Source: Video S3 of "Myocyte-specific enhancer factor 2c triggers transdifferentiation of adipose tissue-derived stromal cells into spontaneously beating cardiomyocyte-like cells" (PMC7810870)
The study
The authors isolate the stromal vascular fraction (SVF), a mixed cell population, from the inguinal subcutaneous fat of adult C57BL/6J mice. They grow it on uncoated plastic in a minimal medium (IMDM, 10% serum, 2-mercaptoethanol) without added inducing factors, and ask whether any of the cells take on features of heart muscle cells.

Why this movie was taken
It belongs to a series following colonies in the primary culture at days 12, 14, 20 and 28. It is a single-panel, greyscale phase-contrast view of live, unlabelled cells with no gene transfer; there is no fluorescent marker. Brightness reflects phase-contrast optics, not a reporter. The frames shown have no clock, scale bar or labels; the frame interval, total duration and magnification are not stated for this movie.

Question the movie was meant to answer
What do the cells and their arrangement look like at this stage of culture, and what movement, if any, do they show?

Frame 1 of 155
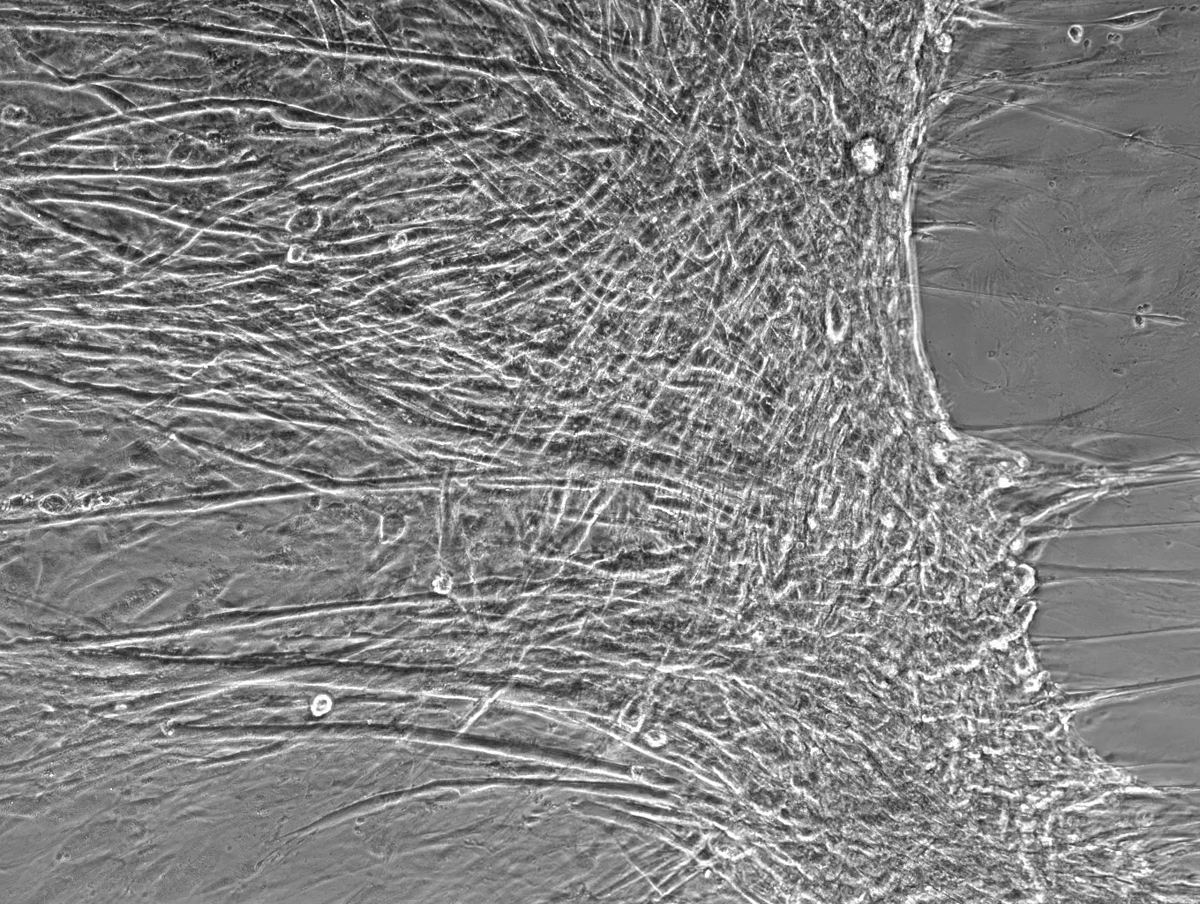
The stromal vascular fraction from mouse subcutaneous fat has built a dense, apparently multilayered colony by about day 20. Such isolates normally contain adipose progenitors and fibroblast-like stromal cells, endothelial cells, pericytes and smooth muscle cells, and immune cells; on plastic, the adherent stromal cells usually take over. Here many long, thin cells or cell bundles run in parallel and fan out from a crowded region where they cross in several directions, while flat, sparse cells spread on the plastic beyond the colony edge. A few rounded cells, perhaps loosely attached or dying, lie on top.

The colony is probably under tension: its margin curves inward as a smooth, taut border, and strands run from the projecting parts of the edge across the plastic, as if anchoring it. Actomyosin in stromal cells could produce this steady pull without any muscle identity.

The experiment asks whether some cells become cardiomyocyte-like without added inducers. Beating would require calcium-triggered sarcomere shortening, and coordinated beating would need electrical or mechanical coupling. Elongated shape alone cannot separate cardiac-like cells from skeletal myotubes, smooth muscle or aligned fibroblasts, and one still frame cannot show contraction. The test is whether the sheet or its border shortens and relaxes repeatedly.

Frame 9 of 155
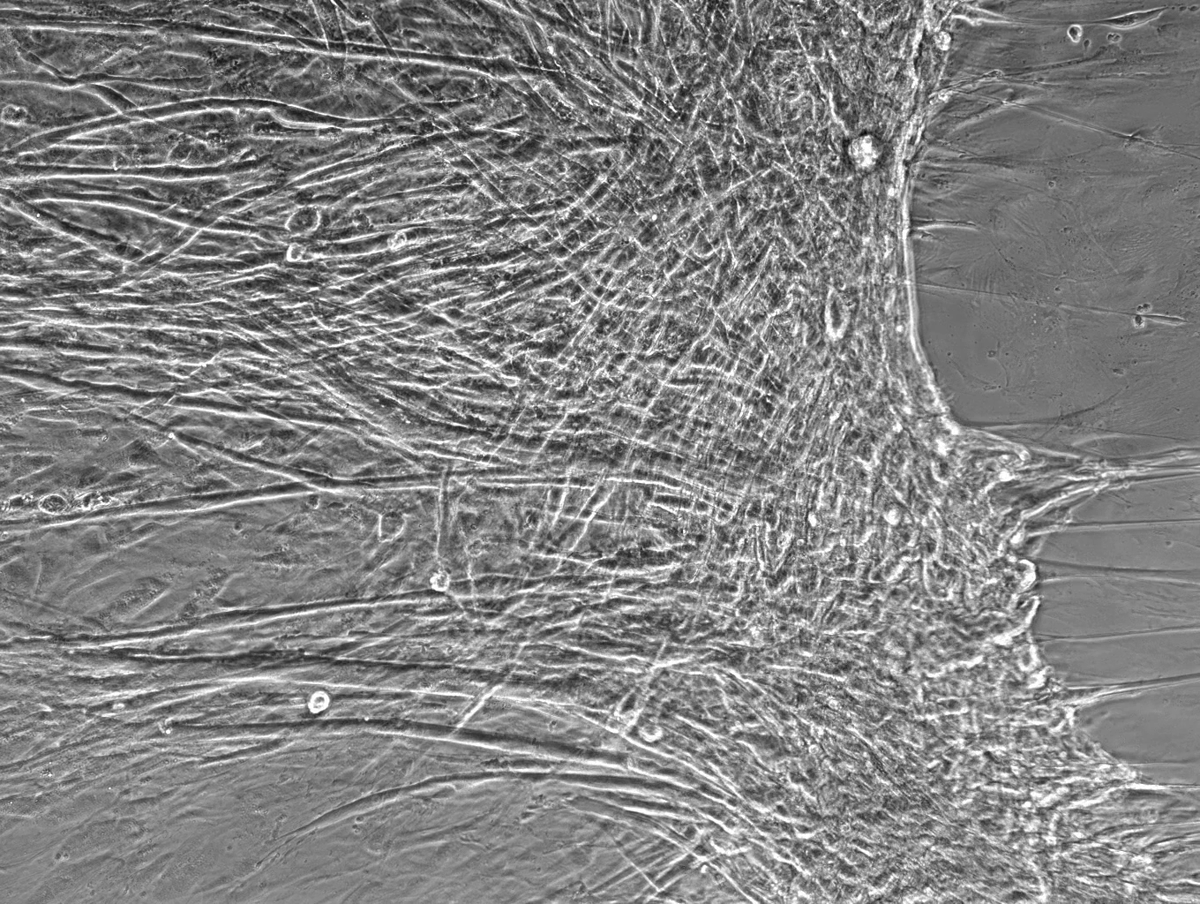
The colony now makes a twitch-like movement: after a nearly still period, the dense sheet shifts abruptly in the last step, while the flat cells on the plastic and the far ends of the fanned bundles barely move. That difference argues against stage or camera shift and points to force generated within the colony. The taut border is pulled slightly inward, and the tissue where the strands anchor slides along the edge. Rounded cells on top move with the sheet, so they are probably passive passengers.

A small settling outward in the first few frames may be the end of an earlier relaxation, but one shift does not establish rhythm. Such a sudden pull is easier to explain by calcium-triggered actomyosin shortening in muscle-like cells than by the slow traction suggested earlier, although the frame interval is unknown. Much of the sheet moves together, perhaps because a few contractile cells drag mechanically linked neighbours. Cardiac, skeletal and smooth-muscle-like cells all remain possible.

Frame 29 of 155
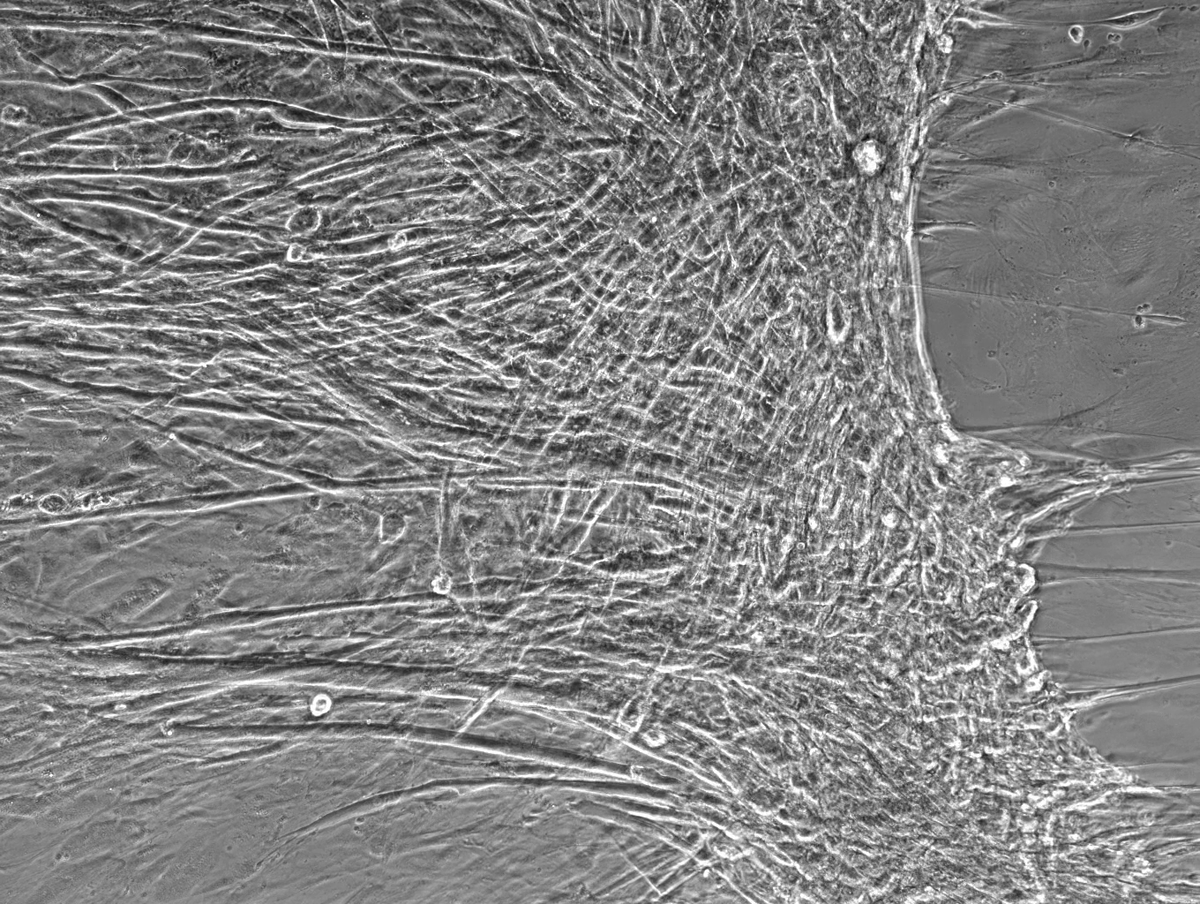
The colony relaxes and then contracts again, which makes a repeated, beat-like cycle more likely than an isolated twitch. After the pull in the last note, the taut border and the tissue behind it recoil outward by about frame 15 and sit almost still, then are tugged inward again at frame 25. By frame 29 they are already most of the way back, while the flat cells on the plastic stay in place.

The contraction has an order. In its first frame the tissue along the free border moves inward and along the edge; one frame later the lower part of the sheet closes, its anchored margin moving inward and the rounded cells on the lower bundles moving the opposite way. Both pulls follow this sequence, so the same contractile cells are probably recruited each time, either because excitation spreads or because slack tissue transmits the pull late.

The tug takes one to two frames and the recoil about six, as expected if calcium triggers shortening and its removal permits relaxation. The lower bundles keep creeping back after the border has stopped, probably viscoelastic recovery. The spacing is 16 frames, but two pulls cannot prove regularity. Skeletal myotubes and smooth-muscle-like cells can contract repeatedly too, so cardiac identity stays open.

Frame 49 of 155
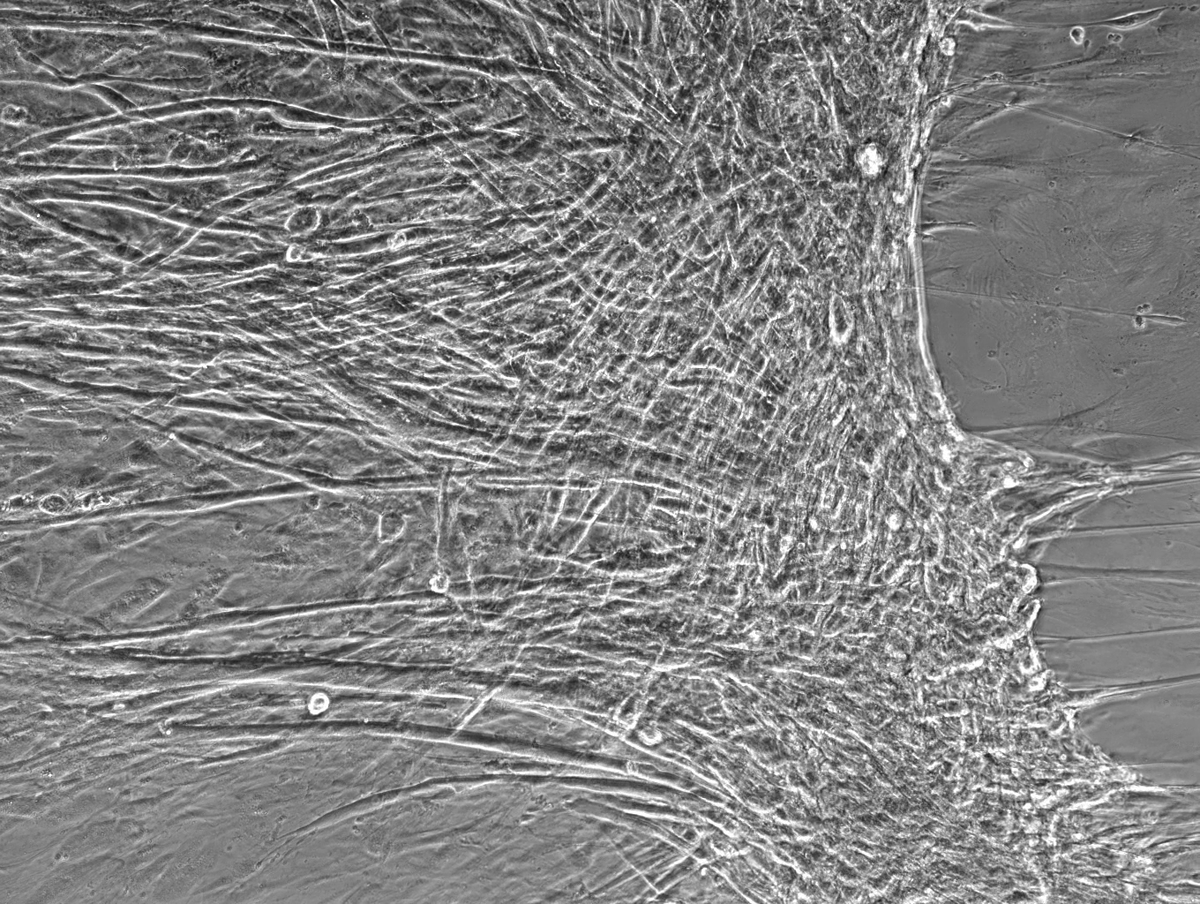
The colony contracts twice more, making four pulls so far, which strengthens the case for repeated beating. It finishes relaxing by about frame 31, is pulled in again at 36 and 37 and is back by 42, only to be pulled again at 44. By frame 48 it has recovered once more, and frame 49 shows it at rest.

The gap before the first of these pulls is 11 frames, against 16 for the previous one, while the shortening and recovery pass through the same positions frame by frame. The resting pause therefore shortened, not the beat itself. The next gap is about 8 frames, although the recovery now skips positions, so some frames are probably missing there. Uneven pauses could come from an immature or unstable pacemaker, or from several weakly coupled contractile cells.

Comparing the partly contracted sheet at frame 29 with the relaxed one now, the taut border has moved outward while rounded cells on the lower bundles have shifted slightly the opposite way. Tissue on both sides therefore seems to be drawn toward the crowded interior, so the force probably arises there rather than at the border. Movement alone still cannot identify the muscle type.

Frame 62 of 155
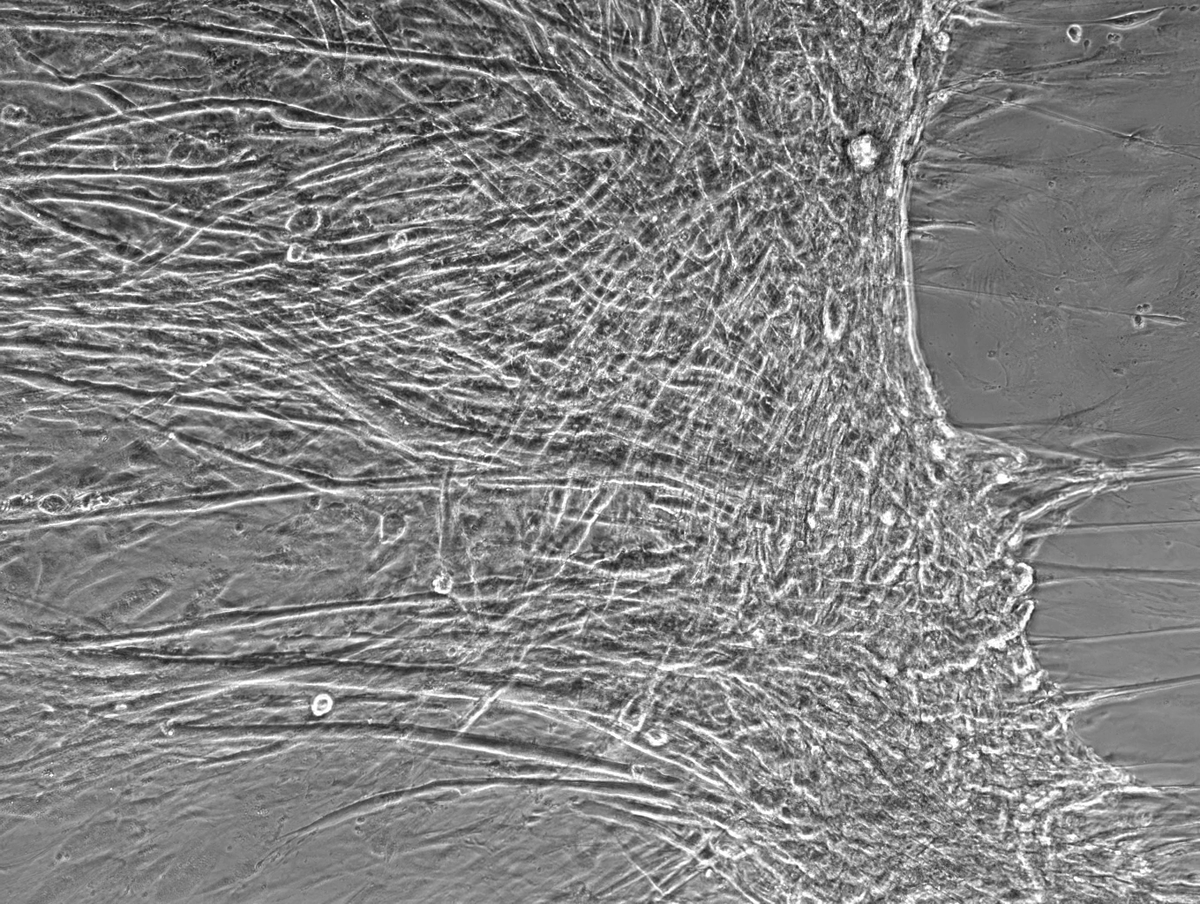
The colony contracts twice more, making six pulls seen so far. It is at rest through frame 51, shortened at frame 53, partly recovered at 55 and fully relaxed by 58, then begins to shorten at 61 and is fully pulled in at 62. Each pull is nearly complete within a frame or two while recovery takes longer, consistent with fast calcium-triggered shortening and slower relaxation.

The relaxed and contracted states support a force source inside the crowded tissue: the taut border moves inward, while rounded cells riding the lower bundles shift the opposite way. The upper tissue moves several times less a short distance behind the margin, so much of the shortening lies in the dense band just inside it. Fine strands at the border keep their outer ends fixed and show more of their length, so substrate anchors probably help stretch the sheet back.

The last three gaps are 8 to 9 frames, shorter than the earlier 16 and 11, but occasional missing frames make the true change in rate uncertain. Similar displacement each time suggests the same contractile group is recruited. Cardiac identity would still need electrical or sarcomere evidence.

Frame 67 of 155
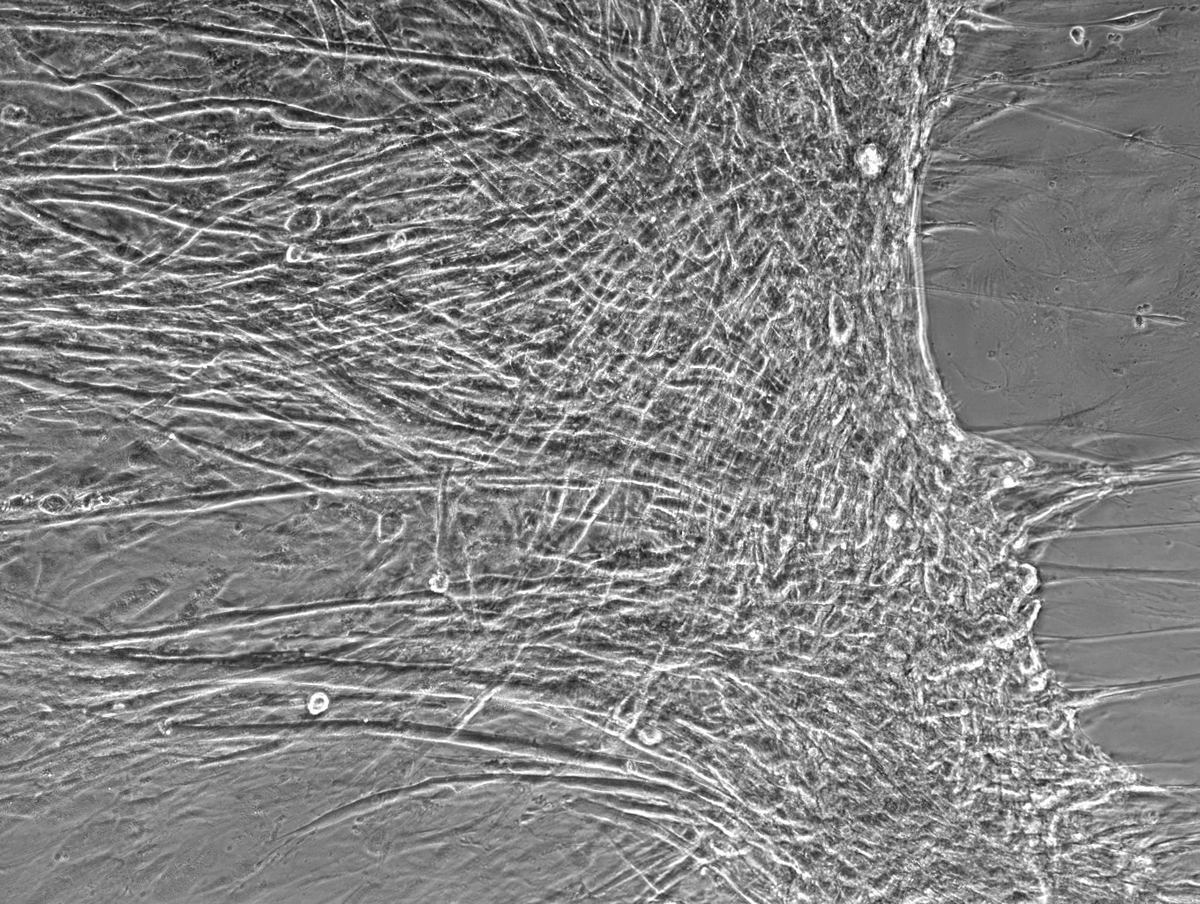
The colony now relaxes from its sixth pull, with no new contraction. The border and the rounded cell riding beside it begin to drift back by frame 63, cover most of the distance by 65 and barely move from 66 to 67. This recovery takes several frames and slows toward its end, as expected if calcium removal lets actomyosin release while stretched matrix and anchors pull the tissue back.

The sheet opens from within: the border moves outward and along the edge, while rounded cells on the lower fanned bundles shift a shorter distance the other way, reaching their furthest point at 63, when the border is already returning. This strengthens the case for force generated in the crowded interior. The smaller, later shift on the bundle side may mean those long, attached bundles resist more than the free margin, that the contractile cells lie nearer the margin, or that the lower part of the sheet is activated later. The flat cells outside stay still, so this is not stage drift. Relaxation of this kind does not distinguish cardiac from other muscle-like cells.

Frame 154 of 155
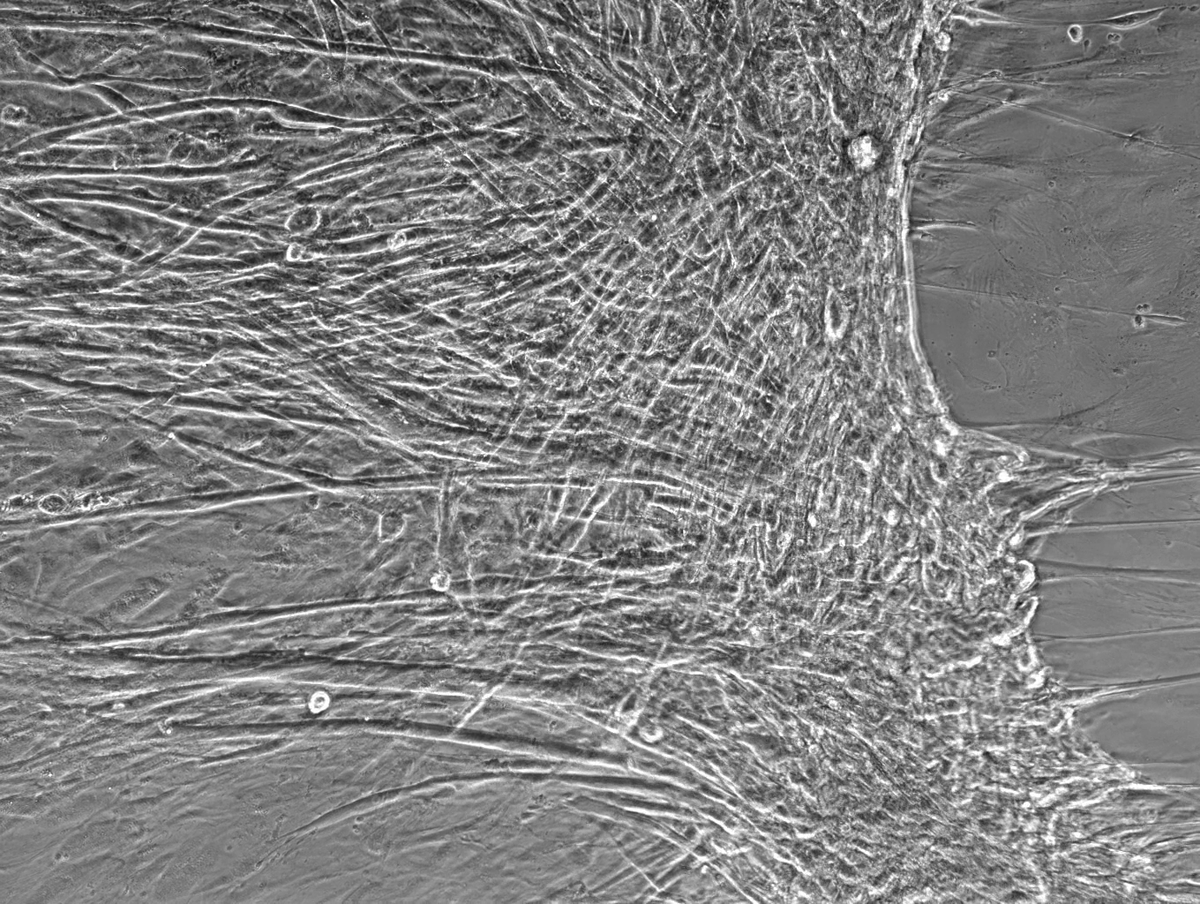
The colony keeps beating through the rest of the movie: at least 13 more pulls follow frame 67, the first at 73 and the last just starting at 154, where the sheet is shortened again. The border returns to nearly the same resting place after each one, while the flat cells on the plastic stay put, so the shortening is reversible and repeated rather than migration or tearing. Pull size does not fade, so the contractile cells show no sign of tiring.

The pauses differ. Before some pulls the lower bundles have crept fully back; before the pull at 112 they have barely begun to, so that beat came early. Frame counts alone are a poor clock here because the recovery skips positions, which suggests missing frames.

Frame 154 catches the opening of a beat. The tissue at the free, concave border has moved inward and along the edge, the anchored lower margin has moved less, and the lower bundles hardly at all. In earlier beats those lower regions close one frame later, so their small shift here reflects timing, not only resistance from the anchors. The same sequence persists, which fits a stable contractile group. Spontaneous, muscle-like contraction is supported; cardiac identity still needs sarcomere, marker or electrical evidence.

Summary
By day 20, adipose SVF has formed a dense, probably multilayered colony that repeatedly shortens and relaxes. Frame 1 catches the end of a recovery. Inward pulls then start at frames 9, 25, 36, 44, 53 and 62, and at least 13 more follow, from 73 to a last one just starting at 154: at least 19 in all.

Each pull is nearly complete within one or two frames, while recovery takes about six where sampling is even. This fits calcium-triggered actomyosin shortening, then relaxation helped by stretched matrix and anchored strands, though calcium was not measured. The tissue at the free concave border moves first and most; about one frame later the lower part of the sheet closes, its anchored margin and its bundles moving toward each other. Distant bundles hardly move and cells on the plastic stay still, so the force is generated within the colony, probably in the dense band just inside the margin. The colony returns to nearly the same relaxed shape each time, so the shortening is reversible rather than migration or tearing.

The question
The movie clearly answers what the cells look like and how they move. Elongated cells or bundles fan from a crowded interior, with a taut margin anchored by strands to the plastic. The colony contracts spontaneously and repeatedly, throughout the movie and without fading. The pauses between beats vary, but the rate in time cannot be given because the frame interval is unknown and some frames appear to be missing.

It answers only partly whether the cells are cardiac-like. Spontaneous beating without added inducers is consistent with that, but skeletal myotubes or smooth-muscle-like cells remain possible. In mouse adipose SVF grown in semi-solid medium, beating clusters contained both troponin T-positive, myogenin-negative thick tubes and myogenin-positive thin tubes [PMC4206990], so a mixture is a real possibility. Sarcomere, marker or electrical evidence is needed.

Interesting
1. The contraction has an order. The free-border region leads and the lower sheet follows about one frame later, in beat after beat; 154 shows the leading phase only. Excitation may spread from a site near the free border, or slack tissue may pass the pull on late. High confidence for the order, low for the cause; test with fast calcium or voltage imaging alongside displacement maps, and gap-junction blockers.

2. The pauses are irregular. Early gaps of 16 and 11 frames surround beats of the same time course, and the pull at 112 arrives before the lower bundles have crept back. An unstable pacemaker or several weakly coupled sources could explain this. Moderate confidence for irregularity, but shorter frame gaps later cannot be read as faster beating; test with evenly timed recording, electrical recording and, to separate cell types, nicotinic blockade and isoproterenol.

3. Non-contractile stromal cells may transmit and restore the force. Strand ends stay fixed while the margin moves, and the lower bundles creep back after the border has stopped. The anchored lower margin still moves most of the distance the free margin does, only later, so anchoring limits it modestly. Moderate confidence for mechanical anchoring, low for which cells are passive; test by laser-cutting strands, traction-force microscopy, and staining for cardiac troponin T, sarcomeric α-actinin and smooth-muscle myosin.

